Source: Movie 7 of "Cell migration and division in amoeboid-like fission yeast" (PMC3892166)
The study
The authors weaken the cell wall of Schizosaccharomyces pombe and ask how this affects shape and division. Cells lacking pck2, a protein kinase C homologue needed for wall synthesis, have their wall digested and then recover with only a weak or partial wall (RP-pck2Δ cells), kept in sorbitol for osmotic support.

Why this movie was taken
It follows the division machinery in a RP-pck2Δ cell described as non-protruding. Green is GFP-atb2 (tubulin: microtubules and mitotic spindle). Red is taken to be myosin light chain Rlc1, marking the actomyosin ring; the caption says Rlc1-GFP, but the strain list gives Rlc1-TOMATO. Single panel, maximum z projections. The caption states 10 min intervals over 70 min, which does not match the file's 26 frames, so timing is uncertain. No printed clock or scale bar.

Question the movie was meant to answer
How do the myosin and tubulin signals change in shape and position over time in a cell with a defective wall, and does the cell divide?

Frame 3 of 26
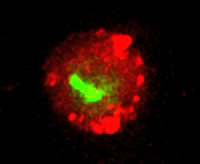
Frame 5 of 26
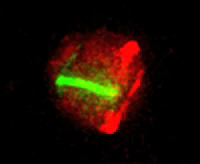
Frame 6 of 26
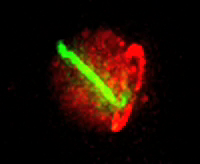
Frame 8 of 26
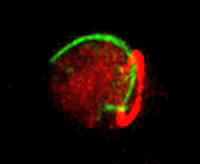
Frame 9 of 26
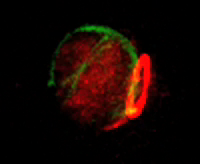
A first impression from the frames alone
Ring moves off the equator while still assembling, and its shrinkage mostly matches sliding on a sphere. In the frames, two Rlc1 masses almost a full cell diameter apart join through thin strands into an apparently closed tilted ring. Over the same interval the array moves from about a third to about 70% of a cell radius from the centre. Up to frame 8 its long dimension falls by about the amount a loop loses by sliding to a smaller circle of a sphere; the further drop by frame 9 slightly exceeds that. Sliding therefore begins before closure, so a complete ring is not needed for it. Ring sliding is known in wall-less S. pombe cells; sliding during assembly, together with the geometric match, is what deserves a second look. Weak anchoring by a defective wall is inference.

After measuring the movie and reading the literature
Weak-walled yeast's division ring slides while assembling
In one round fission yeast cell with a defective wall, the myosin ring drifts to one side while its pieces are still joining, as its authors already reported, and its shrinking is what any loop held on a ball would show, so the size match cannot tell passive sliding from contraction.

In this one weak-walled, round fission yeast cell (1 of 1) the division ring moves sideways before it is a finished ring. Two tests that would prove sliding over the membrane cannot be run: there is no membrane landmark and no z stack.

In frames 1-4 myosin lies as two large masses with scattered clumps. From frame 3 to 9 the upper mass moves from about 57 to 15 degrees around the cell and the lower from about -75 to between -45 and -50, in opposite senses. Offset rises from 0.20 of the cell radius in frame 1 to 0.32 in frame 3 and 0.68 in frame 9, and still rises when measured from a fixed point. The loop is patchy through frame 7 and clearly closed only by frames 8-9.

Some measurements limit this. Clumps left of centre vanish or merge early, adding to the apparent shift. A rigid turn cannot link frames 1-3 to frames 8-9, because the masses end closer than depth could hide, but the margin is small, and frames 3-7 alone do not exclude a turn. The array is never seen exactly on the equator, and by frame 10 it spreads again.

The size match says less than the first reader thought. Length over the sphere's prediction is 1.00-1.08 in frames 3-9, without the claimed extra drop, but 0.93-1.15 for other radii. More importantly, every circle on a sphere obeys this relation. A ring that contracts without furrowing must slide to a smaller circle, and a ring that is pushed must shrink.

One of four other movies opened, Movie 8, shows a similar order: a patchy arc shifts sideways, becomes one piece, then shrinks. Its geometry is untestable. With latrunculin B no ring is seen.

The likeliest explanation is tension in a poorly anchored array pulling it along the cortex towards the nearer pole. Tension and anchoring are untested, and cortical flow or spindle pushing remain open.

The authors already report 'lateral ring sliding during assembly or contraction' in most cells (67/78), citing this movie. Their figures do not plot size against position. Rings also slide in wild-type spheroplasts and in walled anchoring mutants. What is left is a modest caution: in round cells without furrowing, ring diameter alone cannot distinguish contraction from displacement. Low interest.

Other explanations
1) Rigid rolling of the cell or cortex. For: clumps around much of the right rim in f2-f3 and a turning spindle, so some tilt change is possible. Test: mass separation in 3D if both lie on the sphere. Smallest possible at f1-f3 is 75-86 px; largest possible at f8-f9 is 72-73 px, so rigid motion cannot link them if they are the same material. Margin is small, and within the assembly interval it fails to exclude rolling: f3 minimum 75-80 px against f7 maximum 77 px. Sole cause about 0.07; contributing to the early shift about 0.25. 
2) Selective loss or merging of clumps on the left. For: 580 -> 29 bright px. Against: masses also move and the shift continues in f5-f9 with almost no left signal. Contributing about 0.5; sole cause about 0.1. 
3) Cortical or membrane flow, or pushing by the spindle, whose right end nears the ring plane at f5-f6. No test possible; about 0.1. The authors invoke flow for protruding cells. 
4) Display artefact. Thresholds change the numbers little; about 0.03.

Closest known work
Nearest: PMC3892166 (source, passages, Figs 3-6 and supplement opened): same movie, states sliding during assembly; left over is only the size-offset measurement. 
PMC5863765 (passages opened): wild-type spheroplast rings form near the equator (ring/spheroplast diameter about 0.93), then 'slid and disassembled eventually', citing Mishra et al. 2012; differs in reporting sliding after assembly. 
PMC4489101 (passages opened): pxl1Δ rings slide once formed, in walled rods. 
PMC11449445 (passages opened): duc1Δ medial rings slide to one end; low PI(4,5)P2. 
PMC12132425 (abstract only): pmo25 rings slide on the membrane. 
Mishra et al. 2012 was seen only as cited; not found in the search.

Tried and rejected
Stage drift (debris spot a check, fixed-point offset). Rigid rolling as sole cause over f1-f9, though not within f3-f7 alone. Extra drop at f9 beyond the sphere (not reproduced). Sphere match as a test of sliding against constriction (tautological). First automatic tracking in Movie 8 broke the loop into pieces; repeated with joined components.

